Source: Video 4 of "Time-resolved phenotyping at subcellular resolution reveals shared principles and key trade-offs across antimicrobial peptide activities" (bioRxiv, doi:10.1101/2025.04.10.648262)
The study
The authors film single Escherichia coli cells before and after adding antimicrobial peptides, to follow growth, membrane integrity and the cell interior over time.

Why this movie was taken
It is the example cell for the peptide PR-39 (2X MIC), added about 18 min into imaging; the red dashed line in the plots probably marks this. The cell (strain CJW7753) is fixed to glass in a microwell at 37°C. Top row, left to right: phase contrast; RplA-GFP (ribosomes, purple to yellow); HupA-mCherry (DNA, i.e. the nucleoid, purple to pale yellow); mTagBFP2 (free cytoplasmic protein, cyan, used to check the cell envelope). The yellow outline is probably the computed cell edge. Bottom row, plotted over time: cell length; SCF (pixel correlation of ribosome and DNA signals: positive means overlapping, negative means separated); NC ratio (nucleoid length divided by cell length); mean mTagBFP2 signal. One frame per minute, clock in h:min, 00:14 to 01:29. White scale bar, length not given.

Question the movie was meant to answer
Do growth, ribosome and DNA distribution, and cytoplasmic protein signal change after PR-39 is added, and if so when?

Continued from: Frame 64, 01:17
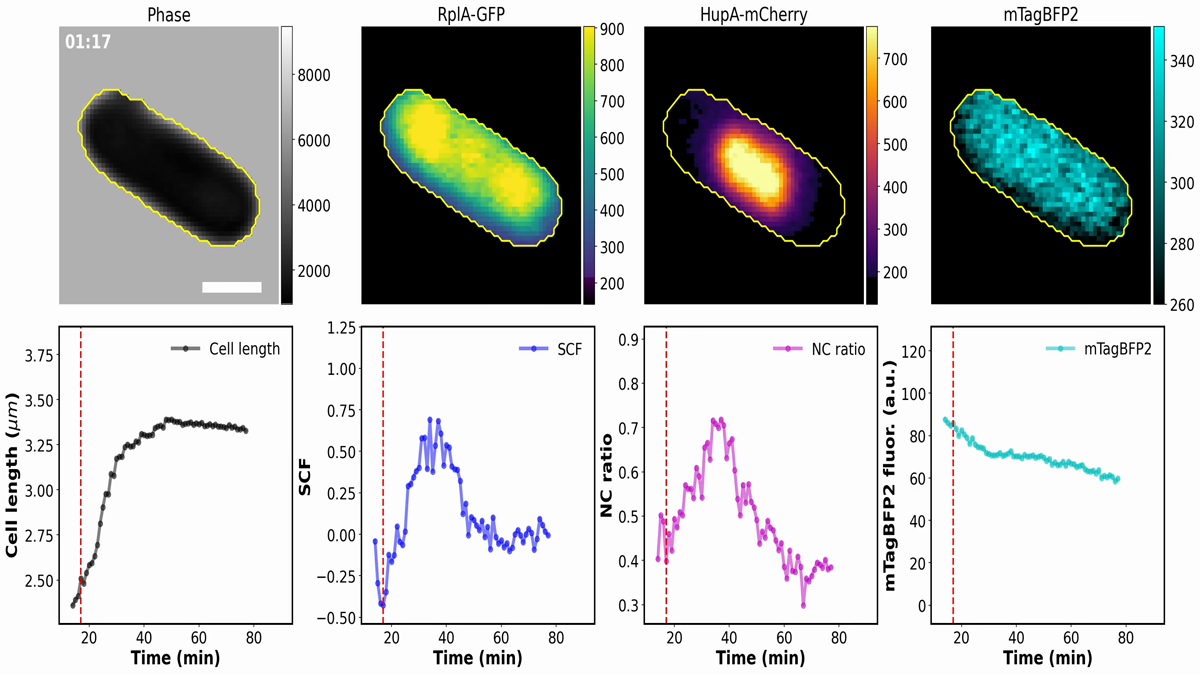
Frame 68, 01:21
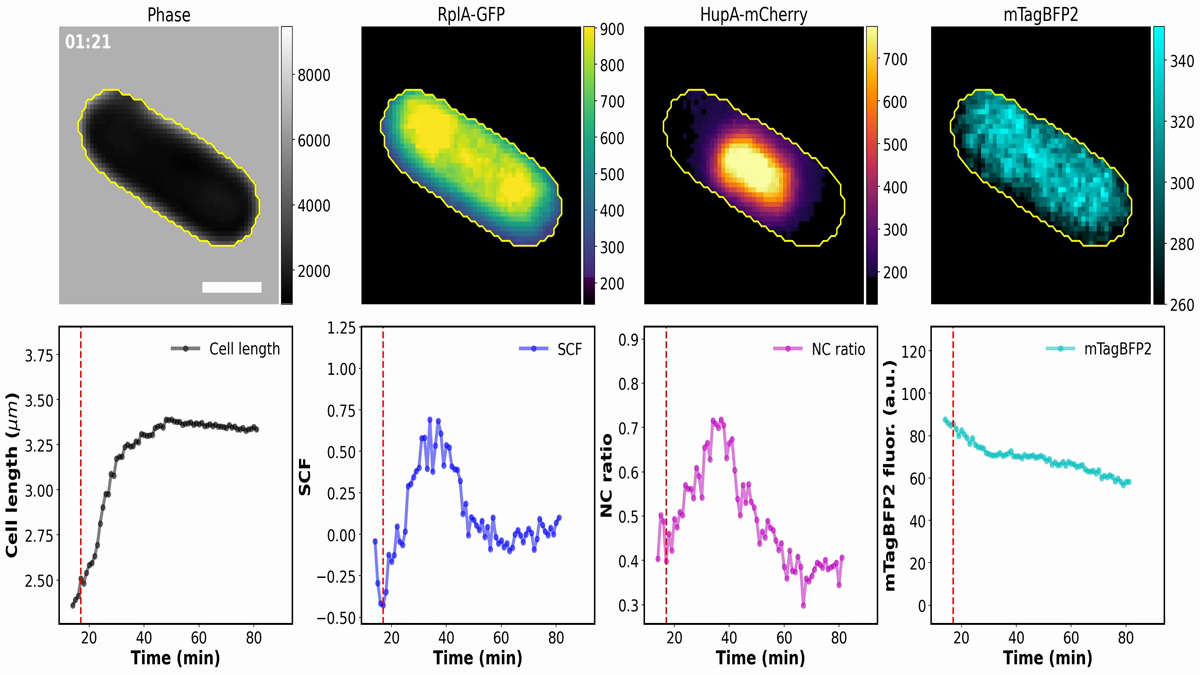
The cell remains arrested about 64 min after PR-39 addition, with no clear sign of recovery or lysis. Its length holds near 3.33-3.34 µm and its area is unchanged, so the cell is neither growing nor shrinking.

The chromosome stays packed in one dense HupA-mCherry mass at mid-cell. The NC ratio dips to about 0.35 for a single point and returns to about 0.40, which is measurement flicker. RplA-GFP still peaks beyond the nucleoid's ends while crossing mid-cell, and SCF edges from zero to about +0.10, the top of its recent range. If anything, this leans toward more mixing with the DNA, the opposite of what rebuilt polysomes should produce, but the rise is too small to call a trend.

mTagBFP2 slips only from about 59 to 58, so the envelope still retains most of its protein. A small-molecule leak, or loss of membrane potential, would not be seen with this marker; in Klebsiella, PR-39 depolarises the membrane without lysis (PMC13162253).

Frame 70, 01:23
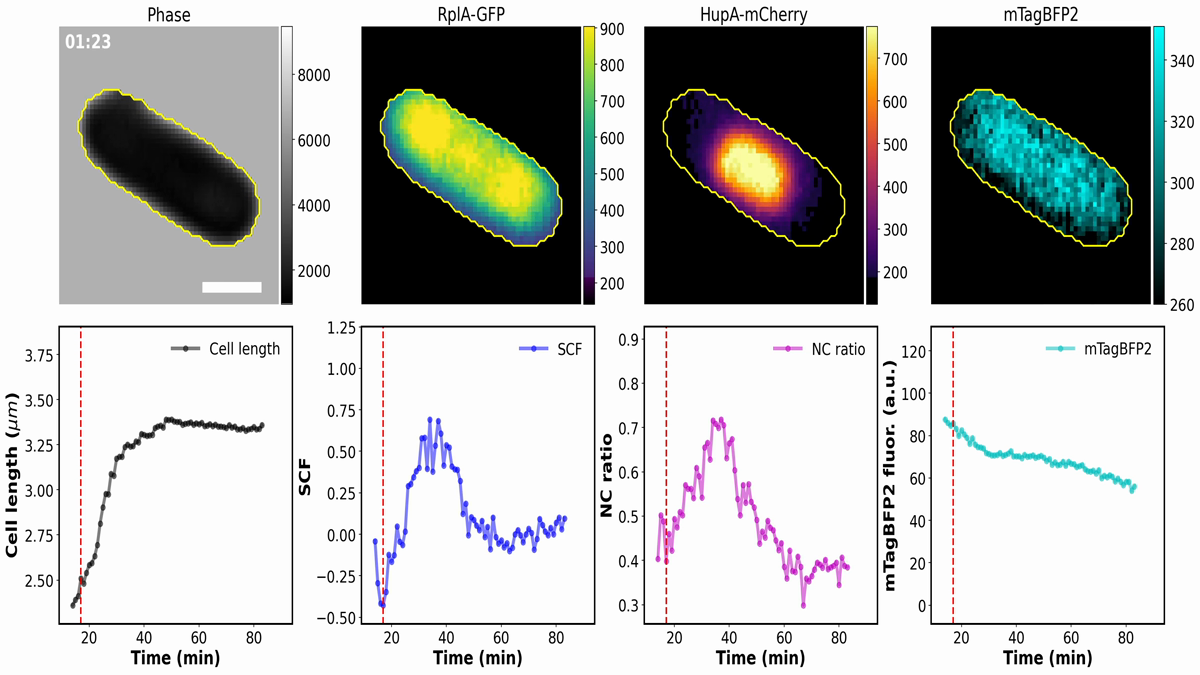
The cell stays arrested about 65 min after PR-39 addition, and its envelope still retains mTagBFP2. At 01:22 the cell briefly turns pale in phase and all three fluorescent signals weaken, which could be mistaken for cytoplasm escaping through a breach. Phase density and the RplA-GFP and HupA-mCherry signals recover within a minute, however. A cell that is not growing, with protein synthesis probably blocked, could not replace lost contents that fast, so a momentary focus slip is much more likely. The mTagBFP2 dip to about 54 and return to 56 fits the same explanation, on top of the slow decline already seen.

Inside, the chromosome remains one compact mid-cell mass (NC ratio near 0.39), with ribosomes richest beyond its ends but still mixed along it. SCF drops to about 0.03 and returns to 0.09, so the drift toward more mixing has not continued. Length reads about 3.36 µm, within outline error and no evidence of regrowth.

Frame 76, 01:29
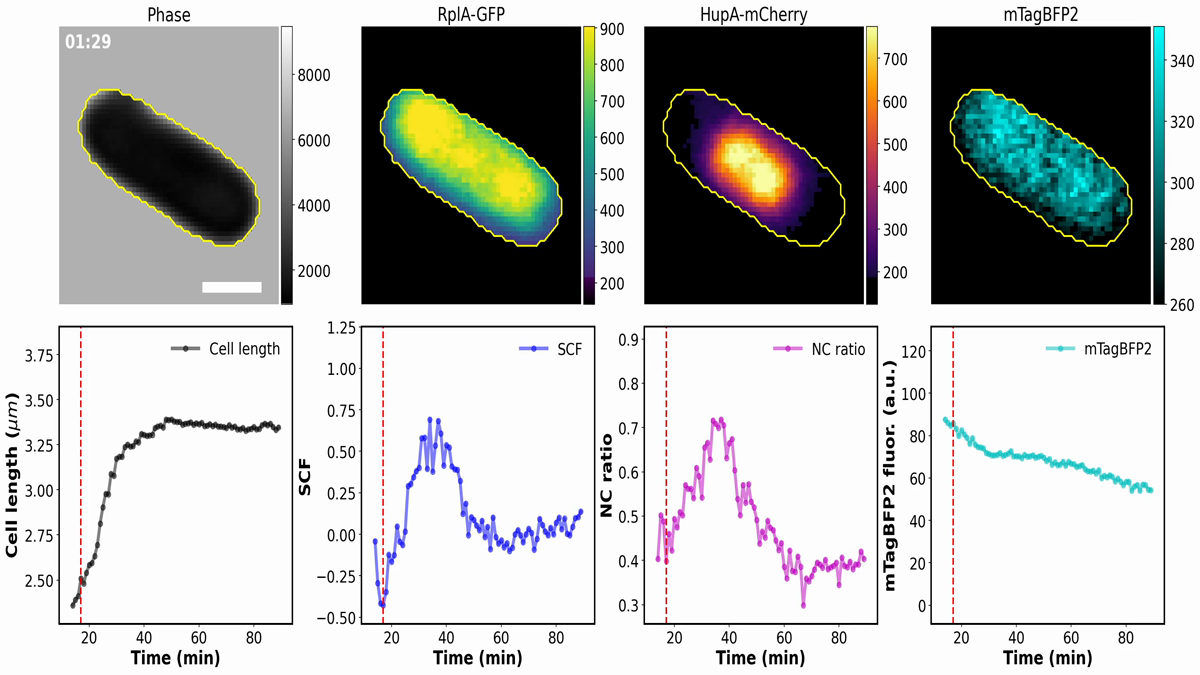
The cell ends the movie still arrested, about 71 min after PR-39 addition, without gross loss of cytoplasmic protein. Length stays near 3.34 µm, and the chromosome remains one undivided mid-cell mass (NC ratio about 0.40). HupA-mCherry looks slightly less intense in its core, but its total over the cell is unchanged, so a small focus change could explain that.

SCF reaches about 0.13, its highest in some 40 min, so the slow drift toward mixing that I discounted at 01:23 may be real after all. RplA-GFP still crosses the nucleoid as well as peaking beyond its ends, giving no sign of rebuilt polysomes or recovery.

mTagBFP2 ends near 54. With the cell no longer growing, mean signal times area is about a fifth below its peak near 50 min, lost without a sudden drop; bleaching, turnover or a slow leak remain possible. Overall, ribosome mixing with DNA began while the cell was still growing at full pace and retaining mTagBFP2, and growth arrest and nucleoid compaction came later. That order favours an internal target, probably translation, over gross membrane rupture. Mixing followed by compaction is not itself specific, because the companion cecropin movie shows it in a cell that breaches. These markers cannot show ribosome binding, loss of membrane potential or whether the cell is dead.

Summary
An E. coli cell organises its cytoplasm without internal membranes: polysomes tend to be excluded from the DNA, so ribosome position indirectly reports translation. Before PR-39 (added at about 17-18 min), this cell was elongating, and its ribosomes were separating from one compact nucleoid (SCF down to −0.42). After addition it kept growing at about 2% of its area per minute, but separation was lost by about 22 min and became overlap from 26 min, peaking near 0.7 at 34-37 min. The nucleoid lengthened meanwhile (NC ratio 0.40 to about 0.71). Growth slowed from about 30 min and ended near 3.39 µm at about 49 min. From about 40 min the nucleoid compacted, settling at an NC ratio near 0.40, while SCF fell back to about zero. The cell then stayed arrested and undivided to 01:29. Mean mTagBFP2 declined from 87 to 54 without a sudden loss. Mixing during full-pace growth, with mTagBFP2 retained, suggests that PR-39 blocks translation and that growth fails later, but ribosome binding was not measured.

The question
Yes for growth, ribosomes and DNA; only partly for the envelope. Ribosome-DNA overlap exceeded its pre-treatment range within about 9 min of addition (00:28). Growth slowed from about 13 min and stopped by about 30 min after addition (00:37, 00:57). The nucleoid expanded until about 00:37, then compacted (00:47 to 01:17). The early mTagBFP2 fall, which began before PR-39, was dilution: mean signal times area rose until about 00:50, then fell by about a fifth. In the companion cecropin movie a breached cell loses nearly all mTagBFP2 within a few minutes and shortens abruptly, so gross rupture is unlikely here; bleaching, turnover and a slow leak cannot be separated. The movie answers when things changed clearly for this one cell. It answers why only partly: the baseline is about four minutes long, SCF varied within it, no untreated cell is shown, and the cecropin cell also goes through mixing and compaction.

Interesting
1. The nucleoid reversed direction, expanding and then compacting as growth stalled. Ribosomal particles from lost polysomes may first invade the DNA, as after rifampicin. The later compaction is harder to explain: loss of transertion acts within minutes in other work (PMC4488752), so slow accumulation of cationic peptide on the DNA is worth testing too. The reversal is clear; the mechanism is a guess. Compare chloramphenicol, rifampicin and an sbmA mutant, while tracking single ribosomal particles and labelled PR-39.

2. The cell grew at its previous pace for about 10 min after PR-39 entered the medium, while ribosomes were already mixing with DNA. Wall synthesis may run on existing enzymes and precursors after translation begins to fail. The apparent speed-up in plotted length at 23-26 min is weaker in cell area and may be measurement scatter. Confidence is moderate for the delay. Test many cells, with a mock addition and a direct translation reporter.

3. RplA-GFP and HupA-mCherry brightened in the slowing and arrested cell while mTagBFP2 faded. Both totals rose, so packing alone is not the cause. Residual synthesis or maturation is possible, but both signals also brighten in the companion cecropin cell after it has lost its free cytoplasmic protein, so brightness is a poor gauge of translation here. The brightening is clear, its cause uncertain. Add a chloramphenicol control, and vary light exposure to assess bleaching.

